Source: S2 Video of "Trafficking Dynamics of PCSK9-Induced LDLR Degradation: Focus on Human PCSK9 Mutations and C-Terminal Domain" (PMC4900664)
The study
The authors fuse fluorescent proteins to PCSK9, a secreted protein that binds LDLR, and to LDLR, and follow both in living cultured cells by confocal microscopy. They compare natural human PCSK9 mutants and truncated forms, either made inside the cells or added from outside.

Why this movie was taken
It covers the extracellular route. Human hepatoma HepG2 cells were transfected with LDLR-EGFP (green, receptor tagged at its C-terminus) and incubated with conditioned medium containing PCSK9 D374Y-mCherry (red, a natural gain-of-function mutant), so the red protein is supplied from outside. Layout: top left green channel, bottom left red channel, bottom right green and red merged; the top right panel is black in the first and last frames. Live confocal imaging (Zeiss LSM 710), one image every 5 min; the printed clock runs from 0.0 to 16.6 h. There is no scale bar in the frames shown.

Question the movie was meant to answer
Where are the added PCSK9 and the LDLR over time, in each cell, and do the amount and location of either signal change?

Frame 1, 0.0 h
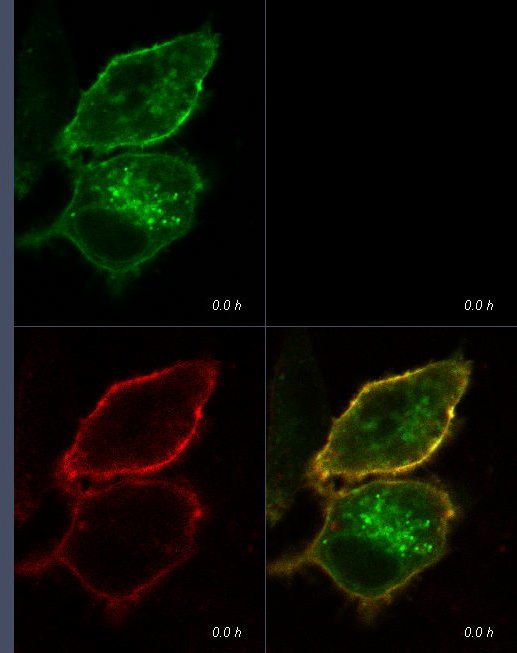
Two LDLR-EGFP-expressing hepatoma cells have bound PCSK9 from the medium at their surfaces, but have taken little inside. LDLR normally carries LDL into the cell through clathrin-coated pits, releases it in acidic endosomes and recycles. From other work, PCSK9 binds the receptor's EGF-A domain and holds on more tightly at acid pH, diverting the receptor to lysosomes; D374Y strengthens that binding 10- to 25-fold [PMC3886665]. The movie asks whether bound PCSK9 enters with LDLR, and what becomes of each. The EGFP sits on the receptor's cytosolic tail while PCSK9's mCherry faces the endosome lumen, so the two tags could be lost at different rates.

PCSK9 outlines both cells and coincides with surface LDLR. The upper cell has more receptor at its membrane and more PCSK9 there, while the dim neighbour at the side, with little LDLR-EGFP, shows little PCSK9; this fits receptor-dependent capture. The lower cell holds much of its LDLR in bright puncta beside the nucleus, nearly all without PCSK9. These are probably secretory or endosomal compartments that the added ligand has not reached. Only a faint PCSK9 spot or two lies inside its margin, so binding preceded clock zero but uptake has barely begun.

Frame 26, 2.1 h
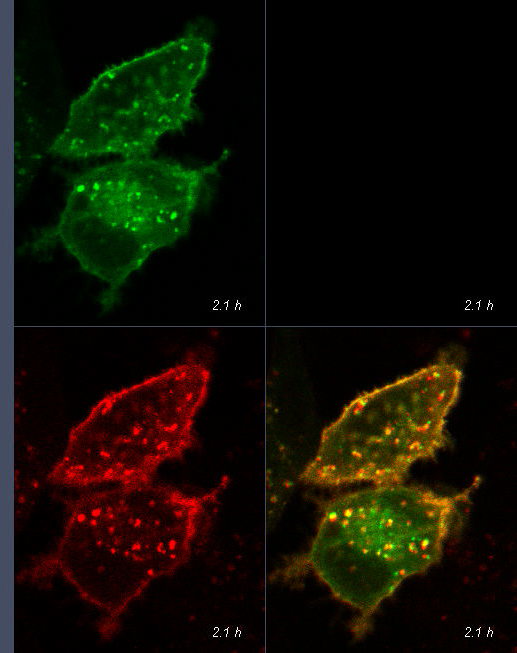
The cells are now internalising PCSK9 together with LDLR, as expected for receptor-mediated endocytosis. Small PCSK9 spots lie inside both margins by 0.3 h, are plentiful by 0.7 h, and become brighter over the next hour, probably as early endosomes fuse and mature while more ligand arrives. Cell-associated PCSK9 doubles in the lower cell and rises by about half in the upper one, mostly in the first 1 to 1.5 h, then levels off, so capture and loss soon roughly balance.

Many of these spots also carry LDLR-EGFP. The upper cell fills with LDLR vesicles, yet its rim keeps about as much LDLR as at the start and carries about a third more PCSK9 on its outer side. Recycling or newly delivered receptors therefore still replace those taken in, and neither cell has lost LDLR overall. In the lower cell, the fine LDLR puncta give way to fewer, larger ones, several now containing PCSK9, so ligand has reached part of that pool; the PCSK9-free haze beside the nucleus is probably receptor in the secretory pathway. Its nucleus fades as fine edge spikes sharpen, so focus has probably moved toward the cell base.

Even the dim neighbour gains a few double-labelled spots. Side-by-side signals could reflect vesicle movement between channel scans, so they don't prove separation.

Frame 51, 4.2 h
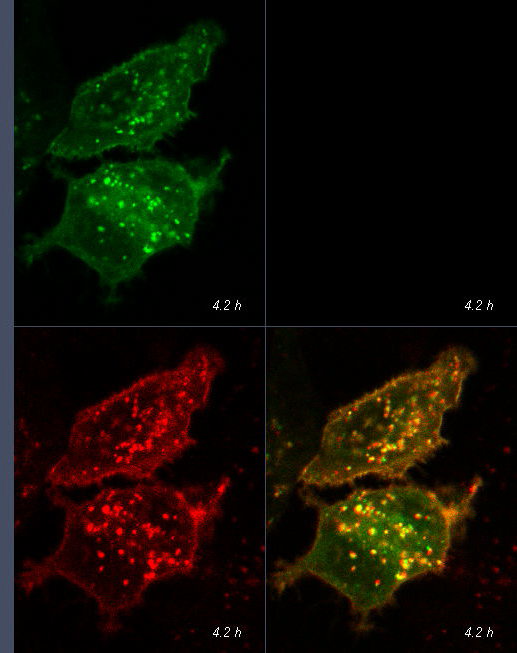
The upper cell is now losing LDLR and PCSK9 from its surface faster than receptor returns, and the lower cell shows a smaller loss. In the upper cell, LDLR on the outer rim falls by about 40% between 2.1 and 3.2 h and PCSK9 by about a third; both recover slightly, while the opposite margin fades mainly after 3.2 h. The double-labelled vesicles stay about as numerous but gather in the cell's interior by 4.2 h. The parallel loss suggests that the pair enters together; bound D374Y probably keeps the receptor from recycling. The lower cell's nucleus is still indistinct, so focus probably lies nearer the cell base and may dim the rims too.

In the lower cell, PCSK9 vesicles become larger and brighter, with little change in number, some clustering near one edge from about 2.8 h. Most of its bright LDLR puncta now carry PCSK9, while the diffuse receptor pool still lacks it, as expected for newly made protein. Its process stays rich in PCSK9, so surface binding continues.

The upper cell's LDLR-EGFP drops by about 15% overall, whereas the lower cell's holds steady. LDLR-EGFP persists in the vesicles, so redistribution dominates and degradation is not demonstrated; the vesicles are probably late endosomes or lysosomes, but no marker identifies them.

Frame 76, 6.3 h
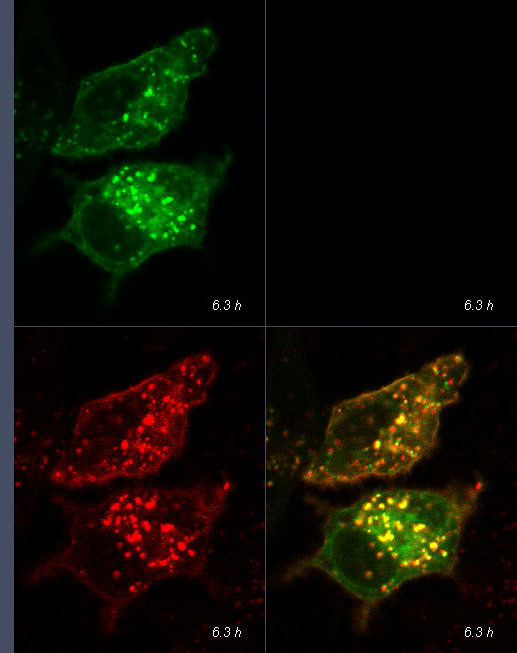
The cells are now concentrating internalised LDLR and PCSK9 in the cytoplasm beside the nucleus. In the lower cell, scattered vesicles become a dense, mostly double-labelled cluster by 5.2 h and remain there, probably as endosomes move along microtubules toward the cell centre and fuse into late endosomes or lysosomes. The upper cell's vesicles also lie mainly to one side of its nucleus. Both nuclei are now clearer, so a shift in focal plane may exaggerate the clustering.

The lower cell's process loses much of its PCSK9 after 4.5 h, leaving a bright tip, and its margin carries less, suggesting that uptake is outpacing new surface binding there. Its LDLR-rich, PCSK9-poor ring around the nucleus fits receptor in the nuclear envelope and ER, supporting a newly made pool.

The upper cell still has a double-labelled rim, so its earlier dimming may have been partly focal. Some of its PCSK9 vesicles show little LDLR-EGFP, but the lower cell's stay bright in both; net receptor degradation remains unproven.

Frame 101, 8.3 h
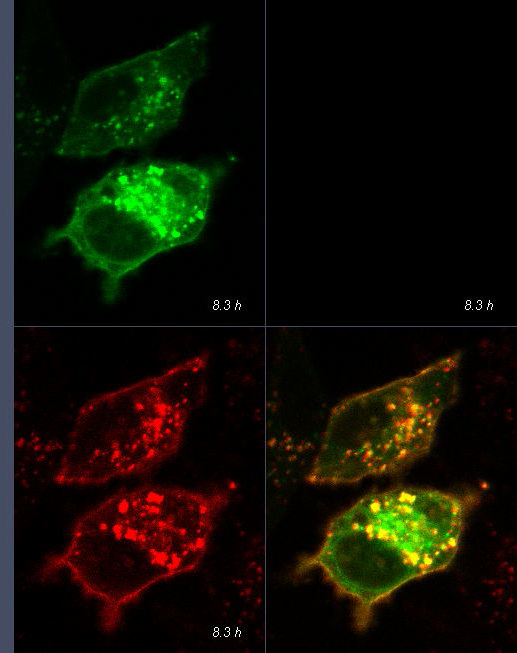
The two cells are now diverging, probably because their receptor supply differs. In the lower cell, LDLR-EGFP rises first, by over a third from about 6.3 h, mainly beside the nucleus in a dense pool with little PCSK9 that is probably newly made receptor in the ER and Golgi. Its margin more than doubles in both proteins from about 6.8 h, but total PCSK9 starts to climb only at about 7.5 to 8 h. That order is expected if new receptors reach the surface and then capture PCSK9 still in the medium. The earlier loss from its margin was therefore temporary or partly focal, not lasting depletion.

Some of its PCSK9 vesicles gather into larger, double-labelled clumps from about 7.3 h, consistent with endosomes or lysosomes clustering or fusing.

In the upper cell, LDLR-EGFP and PCSK9 each fall by about a fifth, at the rim as well as overall, and its vesicles keep the same proportion of the two. Net clearance of both with little replacement could explain this, but so could focus, slow bleaching or acid quenching of EGFP. The lower cell's gain does not rule out bleaching, because strong synthesis could hide it.

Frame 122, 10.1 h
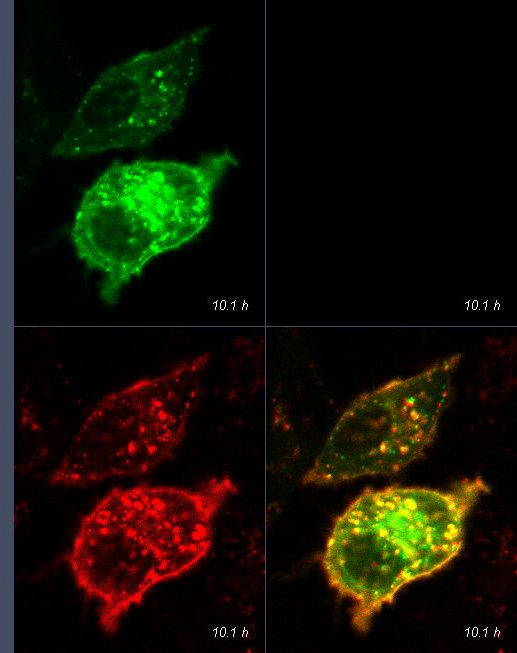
The lower cell is putting more LDLR on its surface and capturing more PCSK9 there, so its receptor supply now appears to exceed clearance. Its LDLR-EGFP rises by about a quarter and its PCSK9 by about 40%. The double-labelled rim brightens most between 8.3 and 9.6 h, and by 10.1 h one process has broadened and is rich in both proteins, while the one on the opposite side has drawn back to a thin, faint strand. The medium therefore still supplies PCSK9. The dense, PCSK9-poor LDLR pool beside the nucleus persists, supporting continued synthesis; slower endocytosis could add to the rim, and rounding or a focal change could thicken it, since spots now overlie the nucleus.

Its large PCSK9 clumps disperse into more widely scattered vesicles from about 9.1 h, so the earlier clumping was at least partly reversible clustering rather than fusion.

The upper cell keeps a similar number of vesicles beside its nucleus, most still carrying both proteins, while its total PCSK9 and LDLR decline slowly. A few LDLR spots lack PCSK9, possibly newly made receptor or vesicles that moved between scans. In the dim neighbour, vesicles that carried both labels at 8.3 h lose LDLR-EGFP faster than PCSK9, which fits receptor degradation or quenching of EGFP.

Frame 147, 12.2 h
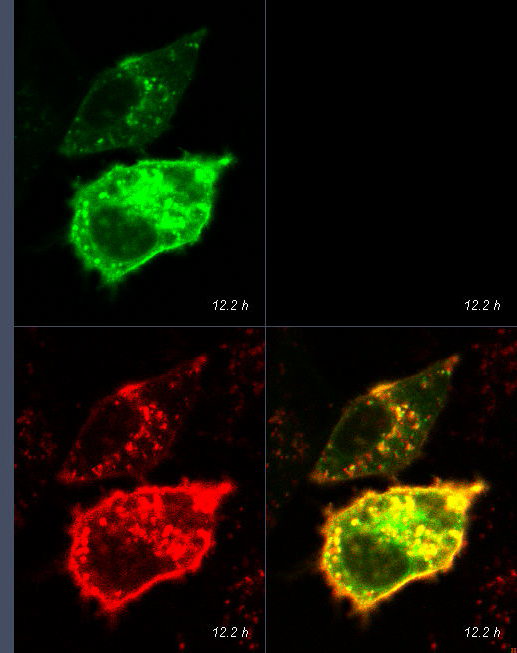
The lower cell's LDLR gain levels off, while PCSK9 keeps accumulating on and in the cell. Its LDLR-EGFP climbs until about 11.6 h and then stops rising, whereas total PCSK9 is still increasing at 12.2 h, so the surge in receptor supply probably ends before ligand capture catches up. The PCSK9 rim strengthens most up to about 10.8 h, then sits near the limit of the display; LDLR rises along the same margin, and the base of the broadened process becomes packed with both. Membrane folding may add to this, as another process shortens and small spikes form around the edge. The PCSK9-poor LDLR pool beside the nucleus starts to shrink after about 10.8 h, from half of the interior to about a third, as double-labelled vesicles spread through it.

The upper cell's PCSK9 vesicles remain plentiful. By 11.8 to 12.2 h they are smaller and curve along one side of the nucleus, many still carrying LDLR. Its rim is weak except for a double-labelled patch.

The dim neighbour's vesicles are now almost purely PCSK9-labelled. The upper cell's vesicles in the same field have not lost LDLR-EGFP in that way, so uniform bleaching alone is unlikely unless they are replenished; receptor breakdown or acid quenching is likely. On the other side, PCSK9 spots without LDLR-EGFP have become dense, probably in untransfected neighbours using endogenous LDLR or another receptor, although stuck aggregates could look similar.

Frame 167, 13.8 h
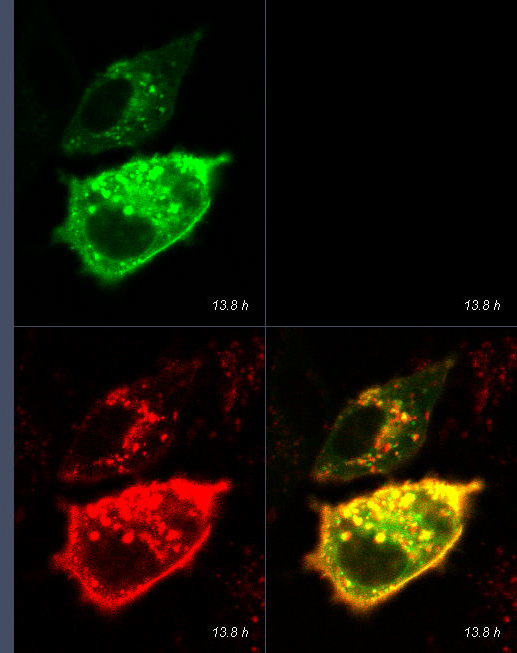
The lower cell's LDLR has begun to fall while its PCSK9 stays high, so receptor supply no longer outpaces loss. LDLR-EGFP drops by roughly 7 to 10% across the interval, and the PCSK9-poor pool beside the nucleus shrinks from about a third of the interior to about an eighth, while total PCSK9 still creeps up. Fading synthesis from the transfected plasmid, with existing receptor moving on to the surface and endosomes, would explain this; bleaching, EGFP quenching or receptor-tail breakdown could add to it. PCSK9 at the rim is close to saturating the display, so further gain there can't be judged.

Its double-labelled bodies vary in size from frame to frame, and by 13.8 h several large, round ones crowd the side facing the upper cell and the edge of the nucleus. Fusion or swelling of late compartments could produce them, but clustering and a focal shift are also possible.

The upper cell draws its remaining PCSK9 inward: its tips and surface patch fade, mostly after 13.3 h, as vesicles merge visually into a curved band beside the nucleus, probably by transport toward the cell centre. Several are PCSK9-rich with little LDLR-EGFP, which fits receptor degradation or EGFP quenching, but LDLR vesicles remain, so clearance is incomplete.

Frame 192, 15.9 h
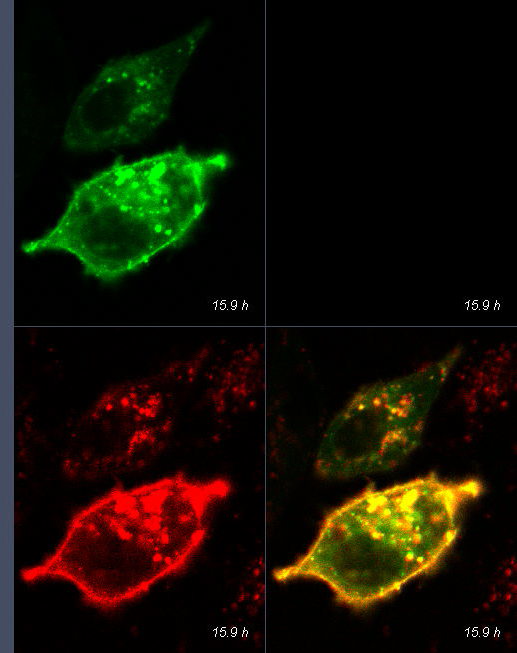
The lower cell is respreading and keeps LDLR and PCSK9 on its surface, but its receptor content continues to decline. It sends out a process on the side where one withdrew earlier, thin at 14.2 to 14.6 h and long by 14.9 h, with a tip rich in both proteins. As it stretches, its double-labelled rim becomes thinner and sharper, so rounding, folding or focus probably exaggerated the earlier thick rim. The rim still persists after nearly 16 h, so neither protein is exhausted there.

LDLR-EGFP falls by a further tenth or so, and PCSK9 stops rising and begins to dip after about 14.8 h. The PCSK9-poor receptor pool has dwindled to a small remnant, which suggests that little new receptor is now entering the secretory pathway, though bleaching could contribute. The vesicles keep both labels, and mainly after 14.8 h they form irregular clumps facing the upper cell, probably by clustering or fusion.

The upper cell's PCSK9 band breaks into smaller groups, and both its proteins fall by about another 14%. Slow clearance with little replenishment is likely, though focus and bleaching may contribute. PCSK9 spots persist in the presumed untransfected neighbours.

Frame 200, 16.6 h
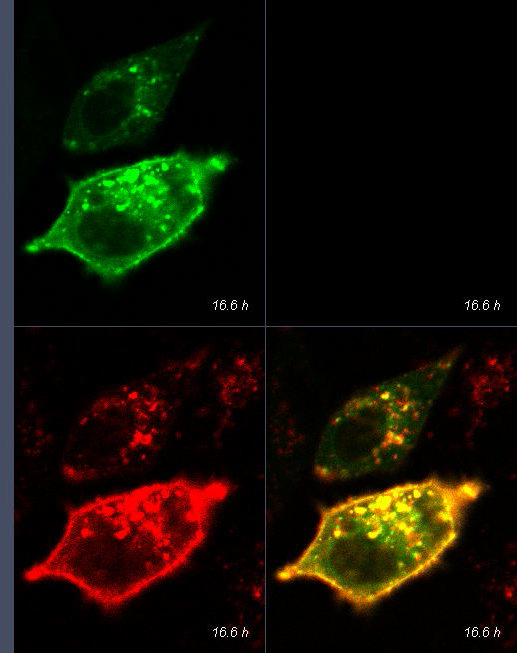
Both cells end the movie with little change in this last interval, but below their earlier peaks. The lower cell's margin and both processes still carry both proteins. Its LDLR-EGFP is about a fifth below its peak near 12 h, and its PCSK9 about a tenth below its later peak, so supply and loss are at best close to balance now. Its irregular clumps resolve from about 16.0 h into many separate, double-labelled bodies that stay on the side facing the upper cell, so clustering explains them better than fusion. Only a thin trace of the PCSK9-poor receptor pool is left around them.

In the upper cell, PCSK9 vesicles scatter and regroup beside the nucleus, and several are bright in both labels at 16.6 h, so individual vesicles fluctuate through movement and focus. Over the whole movie, though, that cell has lost roughly half of its LDLR-EGFP and more than half of its peak PCSK9. Its rim stays poor in both proteins, and a faint LDLR ring around the nucleus suggests limited synthesis.

Overall, added PCSK9 D374Y enters with LDLR and, in these two cells, remains largely with it for hours, whereas the dim neighbour's vesicles kept PCSK9 after LDLR-EGFP had vanished. Without a lysosomal marker, degradation block or ligand-free control, breakdown remains an inference.

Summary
LDLR at the cell surface captures PCSK9 D374Y from the medium and carries it into endosomes. From other work, the acid-stable complex prevents receptor recycling and directs LDLR to lysosomes. At 0.0 h, PCSK9 outlines two LDLR-EGFP-expressing cells but has barely entered. PCSK9 spots lie inside by 0.3 h and are plentiful by 0.7 h, and cell-associated PCSK9 levels off within about 1.5 h. By 4.2 h both cells contain many double-labelled vesicles, and the upper cell's rim has weakened in both proteins.

The cells then diverge. From about 6.3 h, the lower cell gains LDLR beside its nucleus and at its surface; its total PCSK9 follows from about 8 h. LDLR peaks near 12 h, then falls by about a fifth as its PCSK9-poor perinuclear pool dwindles, while PCSK9 peaks later and declines less. At 16.6 h its rim and processes still carry both. The upper cell slowly loses both proteins but keeps vesicles beside its nucleus. Surface levels therefore probably reflect receptor supply balanced against PCSK9-driven uptake. Vesicle clusters form and disperse repeatedly, so clustering need not mean fusion.

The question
Partly answered. Location is clear: PCSK9 and LDLR share the surface at 0.0 h, share many internal vesicles by 4.2 h, and remain largely together in the two bright cells at 16.6 h. The lower cell's perinuclear LDLR pool stays PCSK9-poor, probably because it is newly made receptor, but it is nearly gone by 15 h. Amounts change differently in each cell: in the lower cell both signals roughly double between 6 and 12 h, then LDLR falls; in the upper cell LDLR-EGFP ends at about half its peak and PCSK9 at well under half. Focus, cell shape, possible bleaching and near-saturated PCSK9 signal limit quantification. Degradation is not shown: there is no lysosomal marker, inhibitor or ligand-free control, and only two cells are followed closely.

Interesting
1. In the lower cell LDLR rises 1 to 2 h before PCSK9 and stops rising first, while the upper cell, which began with more surface LDLR, declines in the same medium. A burst of synthesis from the transfected plasmid that later fades is likely (moderate confidence). Cycloheximide or pulse-labelled LDLR, with z-stacks of many cells, would separate synthesis from clearance.

2. In the dim neighbour, vesicles carry both labels until about 8 h, then lose nearly all LDLR-EGFP by 12 to 14 h while keeping much of their PCSK9. The upper cell's vesicles mostly keep both, in roughly constant proportion, although some look PCSK9-rich at 13.8 h. Receptor-tail breakdown or EGFP quenching in acid, without new supply, could explain this; bleaching may add to it (low confidence on which). An acid-resistant receptor tag, LAMP1 and bafilomycin or protease inhibitors would distinguish them.

3. PCSK9 spots with little LDLR-EGFP lie outside the bright cells from the first minutes and become steadily denser, forming large groups by 13.8 h. Untransfected neighbours may internalise PCSK9 through endogenous LDLR; in other work on HepG2 cells, APLP2 can also mediate PCSK9 uptake [PMC4408062], and aggregates are possible (low to moderate confidence). A membrane dye, surface acid wash and LDLR or APLP2 knockout would test this.

